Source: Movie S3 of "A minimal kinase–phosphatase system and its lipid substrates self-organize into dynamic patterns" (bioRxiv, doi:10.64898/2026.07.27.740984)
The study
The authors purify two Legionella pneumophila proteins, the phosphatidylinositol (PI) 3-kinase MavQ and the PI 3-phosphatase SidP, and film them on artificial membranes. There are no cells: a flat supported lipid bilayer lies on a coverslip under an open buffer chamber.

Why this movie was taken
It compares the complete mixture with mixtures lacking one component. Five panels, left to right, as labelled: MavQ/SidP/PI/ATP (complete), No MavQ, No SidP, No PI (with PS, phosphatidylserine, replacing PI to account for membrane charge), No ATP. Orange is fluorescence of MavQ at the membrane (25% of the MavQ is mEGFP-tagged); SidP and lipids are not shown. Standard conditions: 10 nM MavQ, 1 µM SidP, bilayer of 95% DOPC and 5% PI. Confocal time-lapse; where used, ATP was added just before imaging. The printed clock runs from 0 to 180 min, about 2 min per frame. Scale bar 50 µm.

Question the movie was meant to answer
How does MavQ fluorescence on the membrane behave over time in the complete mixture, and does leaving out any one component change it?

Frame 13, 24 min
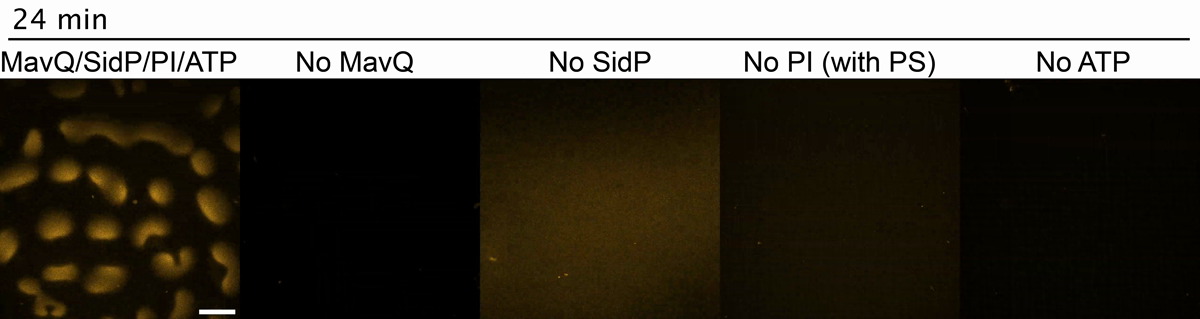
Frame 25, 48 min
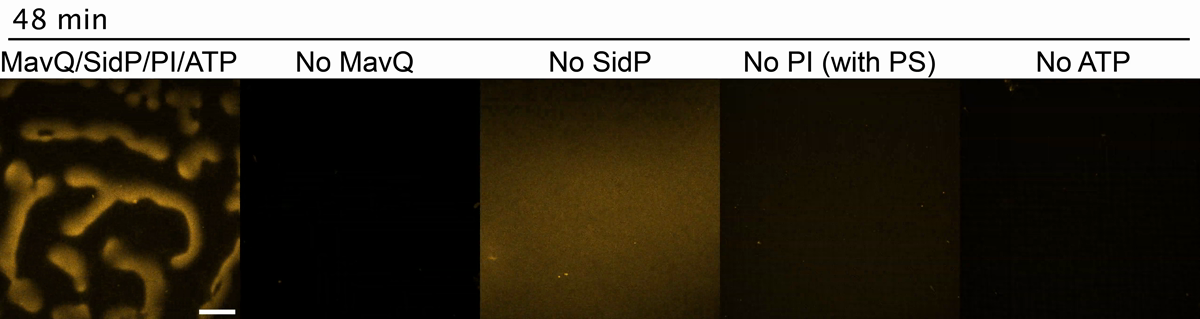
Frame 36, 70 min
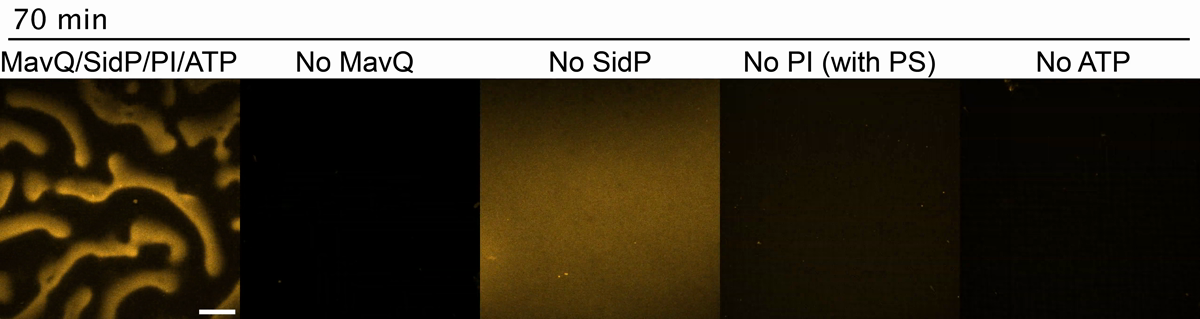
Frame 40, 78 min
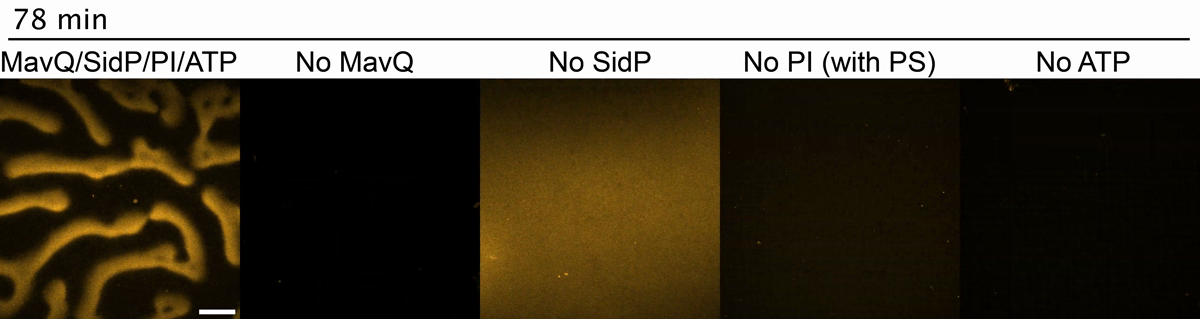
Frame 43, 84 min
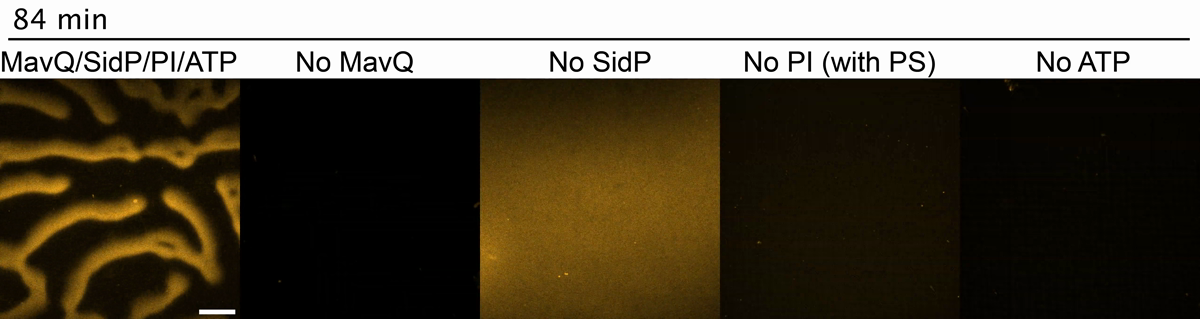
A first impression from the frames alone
MavQ wave speed falls roughly as one over elapsed time, so the fast first front and the late slow bands may follow one ageing law. Multiplying the speeds in my notes by clock time gives a nearly steady product: about 33 µm/min near 8 min, 20 at 14, 5 near 44, 4 near 65-75, 3-3.5 at 90-112, 2-2.5 near 140 and 1.5 at 160-180. The products lie about between 220 and 360 µm while speed changes more than twentyfold. This weakens my earlier reading of two separate speed regimes. One continuously drifting variable could set the kinetics from the start: MavQ or PI3P on the membrane, ADP against ATP, or SidP reaching the membrane. Speeds are rough, mix different edges, and the true start (ATP addition) precedes clock zero by an unknown interval, so the exponent is uncertain.

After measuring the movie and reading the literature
Waves hold steady, then slow; no single law
In this movie the protein bands on an artificial membrane travel at a steady speed for about 45 minutes and only then slow down, and the fast early "wave" is new rings forming one after another rather than bands moving, so a single one-over-time slowing law does not hold.

The reader proposed that MavQ wave speed falls as one over elapsed time, from the first fast front to the last slow bands. The slowing is real; the law is not. Pure 1/t was beaten in 15 of 15 panels from four movies, and the early slope excludes -1 in 13 of 15.

In the main movie, edges measured in every frame pair travel at a steady 5-6 µm/min from about 16 to 45 min and slow only afterwards, to 1.25-1.45 µm/min by 169-177 min. The 15-45 min slope is +0.24 (-0.21 to +0.46). Imposed shifts equal to 11-18 µm/min are recovered in those frames, so fast bands would not have been missed. The steady product came from the later part, where the slope averages -1 but steepens throughout, joined to two early points of another kind.

Those points are the first front. Overlaid frames show a dim halo spreading and rings condensing out of it one by one. Each stays in place and breaks into spots: the ring at 14 min moves one pixel in 2 min, while the gap behind the halo advances 28 and then 46 µm/min. This is one front in one field; S7 overlays are only suggestive.

The plateau is not general. It holds in 8 of 15 panels; other fields, two of the same mixture among them, decline mildly from the start, and panels that soon became uniform decline steeply. What does order the panels is MavQ: speed halves at 151 min or later at 5 nM (5 panels), at 75-129 min at 10 nM (6) and at 53-73 min at 20 nM (3). Each panel is one field and SidP is partly confounded with MavQ.

The cause is untested. Continued MavQ loading, pushing the mixture towards the paper's slow high-coverage side, is my leading inference at only about 35%, because two measurements oppose it: more SidP at fixed MavQ brings slowing sooner, not later, and brightness nearly doubles during the plateau yet levels off while speed still falls. ATP consumption by the kinase-phosphatase cycle, coarsening and SidP decay all remain.

The preprint already says that waves condense into quasi-stationary patterns and shows the kymograph; Fig. 1, 4 and S2-S4, S7 contain no speed-time curve. Its simulation shows no slowing in the span displayed. What is left is modest: a speed-time curve, an onset that is not band motion, a MavQ-ordered slowing, and a caution about averaging speeds over time. Adding fresh ATP, SidP or buffer singly at 90 min would separate the causes.

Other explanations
- Single 1/t ageing law from the start (reader): about 2%. For: -1.0 average slope at 45-180 min in the main panel. Against: 15 of 15 panels fit better otherwise; 13 of 15 early slopes exclude -1; first front does not decay.
- ATP loss / ADP rise from the futile kinase-phosphatase cycle: about 25% as main cause. For: both more MavQ and more SidP bring halving sooner. Against: 1 mM ATP against 10 nM MavQ needs roughly 14 turnovers/s per kinase to be used up in 2 h (inference; kcat not found); bound MavQ rises. No regeneration control.
- SidP losing activity: about 10%. Would raise coverage and slow waves; does not predict earlier slowing with more SidP, nor 5 nM x100 (500 nM SidP) keeping 3.1-3.6 µm/min after 90 min while 10 nM x50 (also 500 nM SidP) falls to about 0.1.
- Coarsening of bands by itself: about 20%. Width 14 to 25 µm tracks speed, may be effect. Model with fixed reservoirs shows no slowing in S20 (1.83-1.88 whole-frame change), but that pools all panels and starts after transients.
- Phototoxicity or bleaching: below 5%; dark control reaches the same kind of state (Fig. S2F), brightness rises.
- Tracking artefact: below 5% for the main plateau (large imposed shifts recovered). The method is noisier in small S6 panels: 15-45 min slope of 10 nM x20 was -0.45, +0.20 and +0.05 with three samplings.
- Front as phase wave or trigger wave: 2-min frames cannot decide.

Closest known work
- PMC13483921 (source preprint; PDF passages and figures opened): same movie and same qualitative slowing into quasi-stationary patterns; speeds only as per-condition means. Left as new: the speed-time curve with its plateau, the non-moving rings at onset, and the earlier halving at higher MavQ.
- PMC8155659 (MinDE on flat bilayers; passages opened): nearest outside paper opened; traveling, standing and stationary modes chosen by protein concentration; no wave-speed decay with time in the passages read.
- PMC9177070, PMC5473585 (Min wave mode and wavelength control; openings only), PMC9470164 (PIP5K cooperative binding; opening only), PMC11639682 (constant-speed trigger waves; opening only): related systems, not ageing of wave speed.

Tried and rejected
- Shifted time origin A/(t+t0): still much worse in the main panel, with t0 37-46 min although ATP is said to be added immediately before 0 min.
- "Plateau in every field": rejected; 8 of 15 only. Seven panels decline early or have intervals excluding 0, including the S6 (-0.30) and S4 (-0.16) fields of the same mixture.
- "5 nM panels never slow to half": softened; 2 of 5 do (177 and 151 min).
- Whole-frame difference as a speed proxy: rises with contrast and edge length.
- Vertical kymographs as sole measure: lines not normal to all bands.
- S4 values in a check used a failed scale-bar detection; corrected with the 90-px bar.
- S6 10 nM x100 as a copy of the main panel: correlation -0.005 at frame 60.
- Panels that become uniform or were low contrast (50 nM, 10% PI, x400, some 20 nM) were left out of; several of them decline steeply from the start in a check (e.g. 20 nM x20 slope -1.27, 20 nM x200 -1.36, 20 nM 10% PI -2.96), which counts against a general plateau.

